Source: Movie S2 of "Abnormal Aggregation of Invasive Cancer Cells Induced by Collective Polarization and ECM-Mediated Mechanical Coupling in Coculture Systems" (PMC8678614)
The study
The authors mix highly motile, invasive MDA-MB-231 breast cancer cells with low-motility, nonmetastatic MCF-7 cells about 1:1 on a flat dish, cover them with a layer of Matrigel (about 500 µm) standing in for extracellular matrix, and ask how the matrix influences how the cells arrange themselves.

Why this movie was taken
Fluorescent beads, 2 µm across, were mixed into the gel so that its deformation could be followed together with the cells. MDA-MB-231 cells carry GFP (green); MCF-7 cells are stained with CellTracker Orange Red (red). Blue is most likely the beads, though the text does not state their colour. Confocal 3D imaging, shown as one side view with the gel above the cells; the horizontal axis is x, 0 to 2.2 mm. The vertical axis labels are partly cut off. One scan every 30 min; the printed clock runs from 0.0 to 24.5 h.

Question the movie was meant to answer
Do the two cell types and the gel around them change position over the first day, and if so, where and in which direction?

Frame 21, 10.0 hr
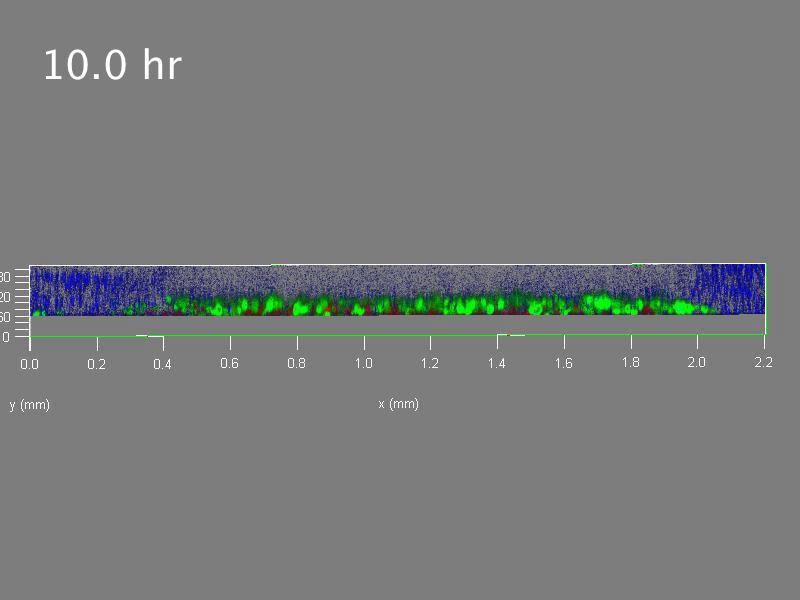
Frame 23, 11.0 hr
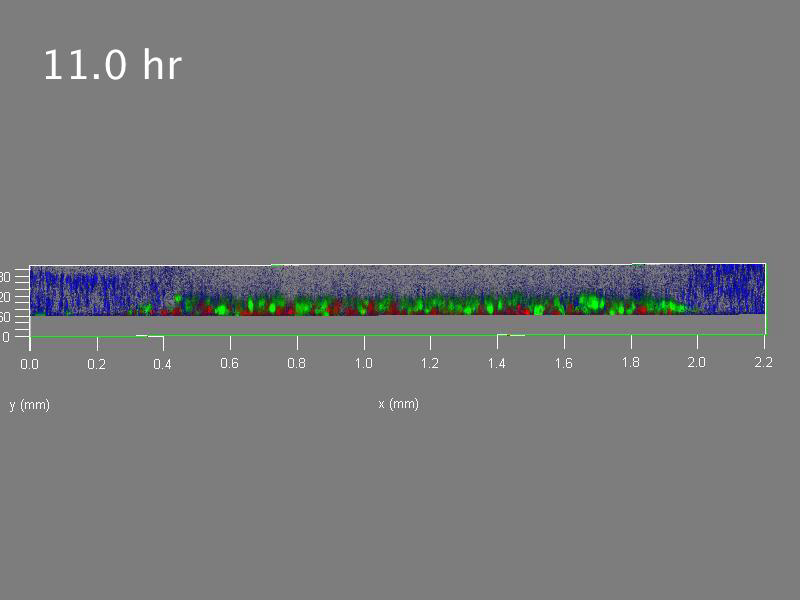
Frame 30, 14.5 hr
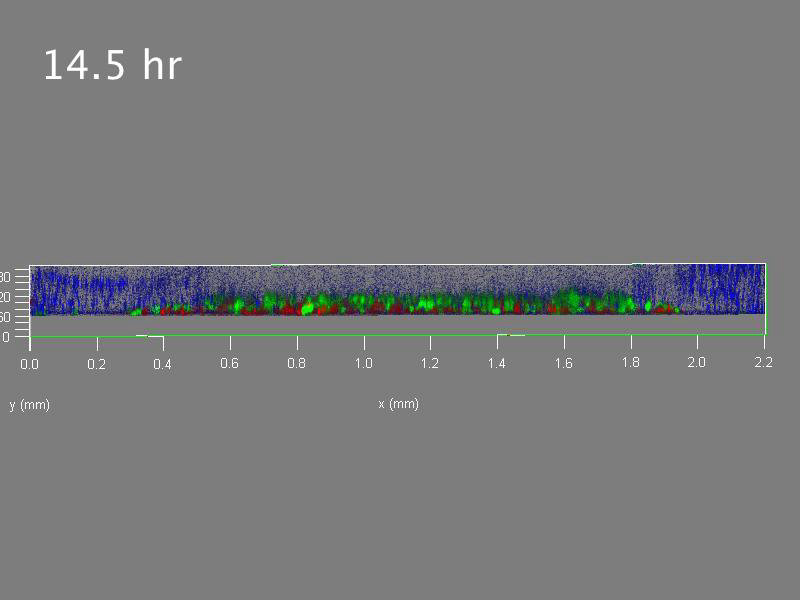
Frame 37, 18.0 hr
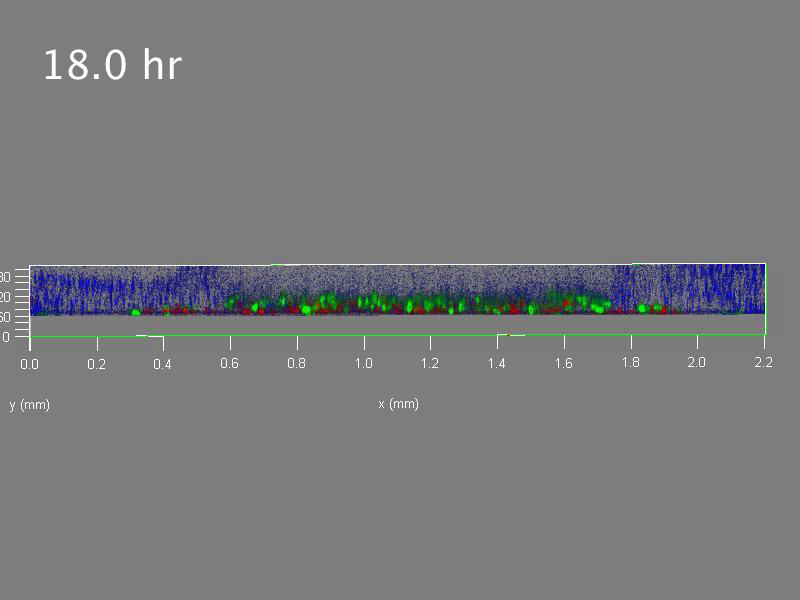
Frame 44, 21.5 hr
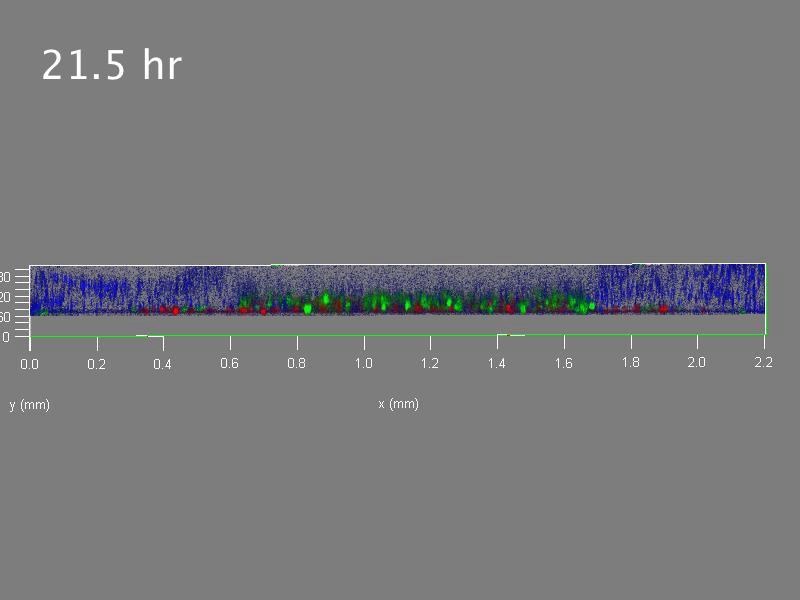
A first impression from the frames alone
Gel shears over stationary MCF-7 cells. Seen: over the shelves bead streaks move inward at mid height (about 25-30 µm/h near the cell edges by 14.5 h) while signal just above the dish hardly moves and the MCF-7 patches stay in place. Inference: a shear zone forms at the level of the two cell types' interface, so MCF-7 cells may feel a lateral drag without migrating, and gel either holds to the dish or slides over MCF-7 cells. This gives a physical route for separating the lines by height that needs no difference in cell-cell affinity.

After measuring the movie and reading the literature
Gel moves inward above a still dish-level layer
In the one movie with beads, gel about 30 micrometres or more above the dish is hauled inward while signal at the dish barely moves, and the same pattern appears beside the cell patch, so it looks like gel held back at the dish rather than a property of the slow cells.

Raw bead tracks and an anchored-versus-free gel test are what this claim needs, and neither is available. What follows rests on one projected side-view movie.

Bead streaks converge on the aggregate from both sides, so stage drift is not the cause. At 15-20 h, 4 of 6 overlapping shelf windows show a slow base under faster gel: all three on the left and the outermost on the right. The two inner right windows show no slowing down to 12 µm. At 19.5-24.5 h it is 5 of 6. At 11.5-15 h, when the first reader placed it, only 1 of 6 is clean, although mid-height gel on the left does move at 32.6 µm/h.

On the left at 15-20 h, speed climbs from 1.6 µm/h at 6 µm above the base to about 13 at 33 µm, then is roughly level. Optical blur might create a gradient from fixed dish beads under sliding gel. In simulations at 12 µm/h, slip jumped between near zero and near full speed, whereas graded shear gave intermediate speeds such as those seen. That favours shear on the left shelf, without excluding mixed speeds along the line of sight.

The interface between the two cell types is not needed. To the left of the patch, without red cells, speed also falls, from 4.5 to 0.2 µm/h. At that low speed simulated slip with strong blur also looks graded, so this control argues against an MCF-7 effect but does not settle shear against slip. Red bleed-through is unlikely.

Timing is weak. Red and green levels step at frames 22-23, red rises about 15 µm in the stack, and before 11 h low rows outside the left edge moved at least as fast as gel above.

MCF-7 cells are not all stationary. Left-shelf red drifts inward at 5.0, 2.1, then about 0 µm/h, but right-shelf red does not. In top-view movie S3, red-dominated inner-rim patches move inward at 2-6 µm/h in frames 22-36. Drag, active movement or cohesion could do this.

The paper reports gel pulled to the centre and MCF-7 as a solid-like substrate, and says both lines move in synchrony. No main figure plots gel motion. A Matrigel study already describes cells co-moving with matrix, with creep against a rigid base.

The gradient is thus probably ordinary gel anchoring at the dish. Its role in separating the two lines is untested.

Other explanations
1. Gel slips freely over beads or debris stuck to the dish, no graded shear (about 25%). For: a thin continuous blue line at the base; inner right windows fast down to 12 µm; outside control compatible with it. Against: intermediate speeds on the left shelf.
2. z-drift or a display change makes the still layer appear (contributor to the onset, about 60%; sole cause under 10%). For: red rises about 15 µm; red and green step at frames 22-23. Against: my dish-line centroid moves under 1 row, though that measure is rough.
3. Shear specific to the MDA/MCF-7 interface, as first inferred (about 7%). Against: a similar profile with no red cells.
4. Red bleed-through (under 5%). Against: still layer without red; blue-red correlation -0.23 to -0.34 in the shelf rows within 27 µm of the bottom. Masking by the display could contribute to that negative value.
5. Stage drift: excluded, since left and right move oppositely.

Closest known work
PMC6834294 (Matrigel patterning reflects multicellular contractility; passages opened) is the nearest opened outside paper: cells co-move with local ECM as they contract, and its model lets Matrigel creep between a rigid substrate and the cell. Same idea; differs in having cells on top of the gel, one cell type per culture, and no depth profile in the passages read.
PMC8678614 (source, opened): same movie, inward gel pull, no depth profile.
Left as new: a measured height profile of gel speed beside and over left-behind MCF-7 cells, from one movie.
Not opened, seen in search only: PMC12914736 (3D traction force review), PMC3316584 and PMC4909212 (matrix displacement around cancer cells), PMC6590889 (MDA-MB-231 aggregation in Matrigel). Ten searches found no such height profile.

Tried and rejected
All-window correlation before 11 h: basal shelf peaks too weak. A check capped speeds at 27 µm/h; widened in a check. First pooled right-shelf basal speed was inconsistent; split into windows in a check, which showed the outer one slow at the base and the inner two not. S3 red without a green filter: gaps between green cells share green's motion; redone in red-dominated patches. My first report said no smear simulation had been run; it now has been. It used one gel profile, no depth spread of speeds and no occlusion by cells, so it is indicative only.

